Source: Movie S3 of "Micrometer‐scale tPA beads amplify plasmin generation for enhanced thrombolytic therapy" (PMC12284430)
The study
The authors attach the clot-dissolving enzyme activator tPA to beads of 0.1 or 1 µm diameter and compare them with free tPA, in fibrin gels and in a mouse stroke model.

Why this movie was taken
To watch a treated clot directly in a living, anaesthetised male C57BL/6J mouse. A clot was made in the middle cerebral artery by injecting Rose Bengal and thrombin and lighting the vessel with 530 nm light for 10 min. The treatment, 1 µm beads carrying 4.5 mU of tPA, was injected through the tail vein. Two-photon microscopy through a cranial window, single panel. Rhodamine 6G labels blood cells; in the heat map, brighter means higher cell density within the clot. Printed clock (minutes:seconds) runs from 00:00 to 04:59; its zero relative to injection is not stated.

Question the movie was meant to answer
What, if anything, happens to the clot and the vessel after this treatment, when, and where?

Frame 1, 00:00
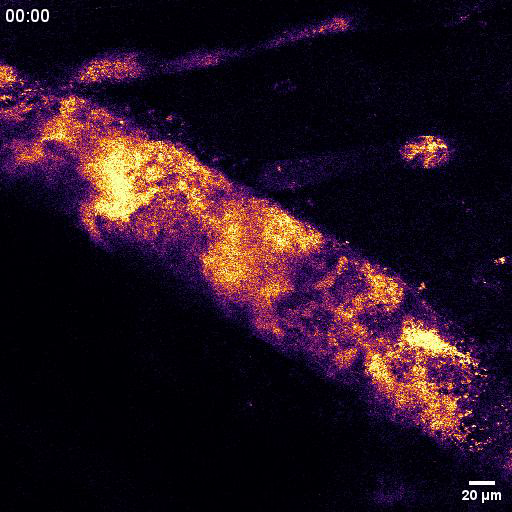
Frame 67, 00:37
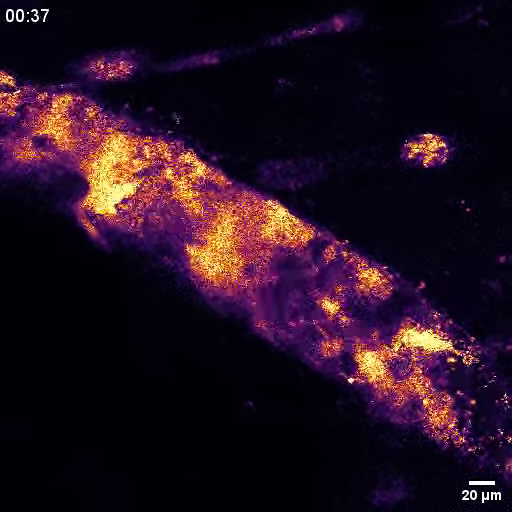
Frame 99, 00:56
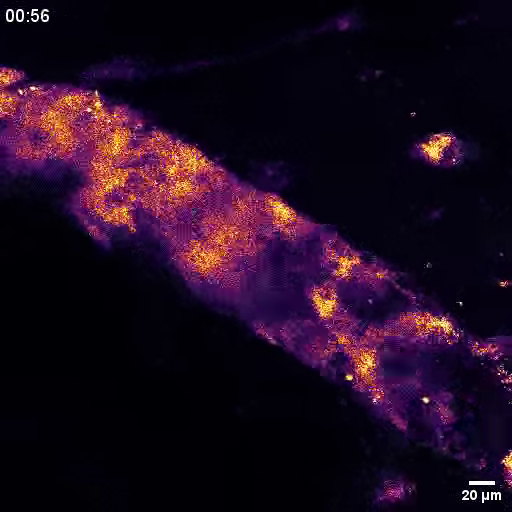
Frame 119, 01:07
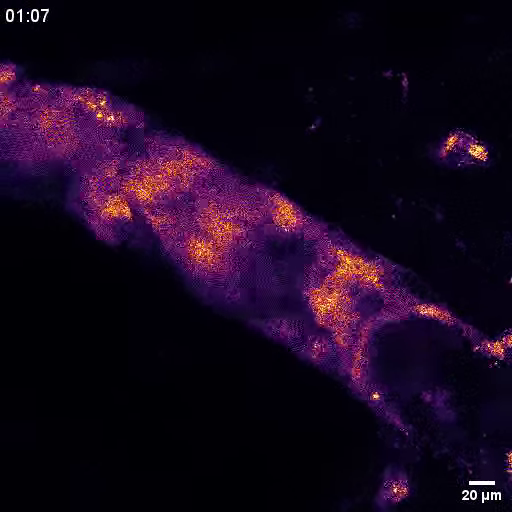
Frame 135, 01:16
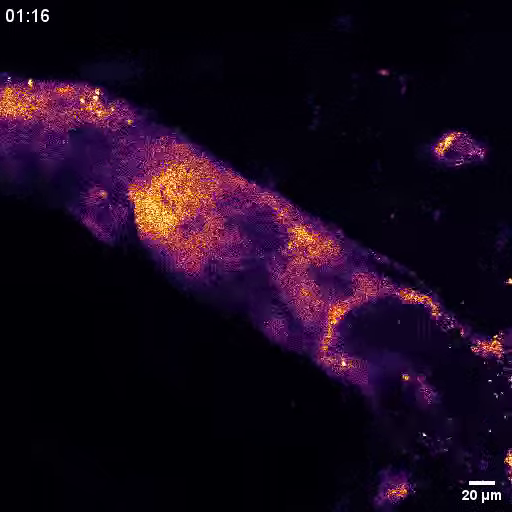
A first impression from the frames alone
A single-frame slanted bright line suggests a fast cell in the neighbouring vessel while the artery is still plugged. Seen: at 00:25 (frame 45) a thin, broken, nearly straight line about 75 µm long lies along the downstream part of the thin vessel. It is absent in the sampled frames on either side. Shorter dashes appear nearby at about 00:16 and 00:42. Established: in a raster scan, a bright cell moving fast along the scan direction is caught at a displaced position on successive lines and draws a slanted broken line. Inference: this vessel, or one beside it, carried fast cells while the artery's clot only crept. If lines are scanned top to bottom, the cell moved the same way as the clot. The notes used this vessel only as a position reference, but the line may hold a real velocity.

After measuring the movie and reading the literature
One streak hints at fast flow beside clot
While a clot still blocked a mouse brain artery, one of 523 video frames caught a broken slanted line that may be a tiny bright particle racing past, but half of it lies outside the thin vessel first credited with it, and neither its cause nor its speed can be settled from this compressed movie.

The decisive tests cannot be run here: there are no raw scan lines, no second channel, no plasma dye, and no stated line time or scan direction. What follows rests on one clear streak and one faint track.

The artery is plugged for the first 90 seconds. At 00:25, in 1 of 523 frames, a slanted broken line crosses the area above the artery's downstream end. It is real in the file: 22 of 22 consecutive rows, about 4.9 px further left on each lower row, one row thick, absent from both neighbouring frames. No other frame has a line like it, by a search that finds most injected bright streaks but misses faint ones.

The location needs correcting. Half the line overlaps the thin vessel; the rest runs above its visible edge. The vessel's own bright content keeps its texture for seconds, so the cells seen there were probably stuck, though compression inflates that measure. A second dotted track at 00:22 steps about 12 px per row, still higher, where no vessel is labelled. The dashes reported at 00:16 and 00:42 were not found.

A raster scan draws such marks when something small moves nearly in step with it. Supporting this, brief dashes run along rows, 29 against 1 along columns, and after the artery reopens 20 of 22 lie in brighter regions, mostly the artery. The open lumen looks dark, because the dye marks cells and not plasma, so an unseen flowing lumen beside the thin vessel is possible. It is not shown.

Interference at nearly the line rate is the main rival. Continuing the streak above and below, with wrap-round, gave 0 hits in 84 rows, and the second track gave 0 in 59. That speaks against a lasting signal but not against a burst of about 25 ms. An early hint that dashes cluster in the upper-left corner (6 of 7) shrank to 2 of 2 or 4 of 10 frames when the clock and edges were excluded, in a corner chosen after looking. I give it little weight.

A speed of 2.2 to 3.3 mm/s can be computed but should not be used: the printed and published bars differ about 1.5-fold, timing is not stated, and long lines select one speed. If scanning runs downwards, motion was down-left; the artery flows up-left. Dash width, 2 to 3 µm, would suit a platelet or bead; this too is inference.

The paper does not mention the event. Flow near an occluded artery and speed from fast scans are both known.

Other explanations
1. A short burst of electrical or optical interference near the line rate (about 0.2). For: one spot per row with nearly constant shift, one row thick, two long tracks over background. Against: 0 hits on continuation, drifting step, none in Movie S2. A burst of about 25 ms is not excluded.
2. Fast cell inside the thin labelled vessel, as first proposed (about 0.2, part of the 0.6). For: half the line overlaps the vessel. Against: the other half is above it and its visible cells look stationary.
3. Debris in saline or CSF above the brain (about 0.1). For: crossing slopes, no vessel. Against: millimetres per second while sharp in one optical section.
4. Codec artefact or drawn line (about 0.05). For: heavy compression. Against: near display maximum, curved, 22 rows.
5. A real thin fibre (about 0.05). Against: absent 0.57 s before and after.

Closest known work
Nearest opened: PMC3383695 (passages), two-photon line-scanning PIV, mouse blood speeds up to 84 mm/s. Same: speed from displacement between fast scan lines. Differs: deliberate, calibrated repeated line scans in defined vessels.
PMC7067739 (passages): red-cell velocity in rat pial arterioles after distal MCA occlusion; neighbouring vessels keep flowing during occlusion. Differs: rat, line scans, no beads.
PMC11526934 (passages): calibrated pial flow velocity after MCA stroke in mice.
PMC9191662 (abstract only): ultrafast two-photon imaging of mouse cortical flow.
Left as new: only one accidental streak in this clot model. No paper reporting such a streak was found in 7 searches.

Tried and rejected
Clustering of early dashes in the upper-left corner: strong at first, weak after excluding clock and edges. An end to corner dashes after clearance: rejected, 7 later frames at the lower threshold. Step-direction sign test: 87 against 70 over the movie, 11 against 8 in the corner early on, much of it codec texture in frame 51; uninformative. Long-line integral search: swamped by edges and keyframe changes. First dash detector: thousands of noise components. Texture correlation: a dark patch also gave 0.09-0.64, so compression inflates it. The Movie S2 dark-area count in a check had zero qualifying area and was not used. A check returned nothing.

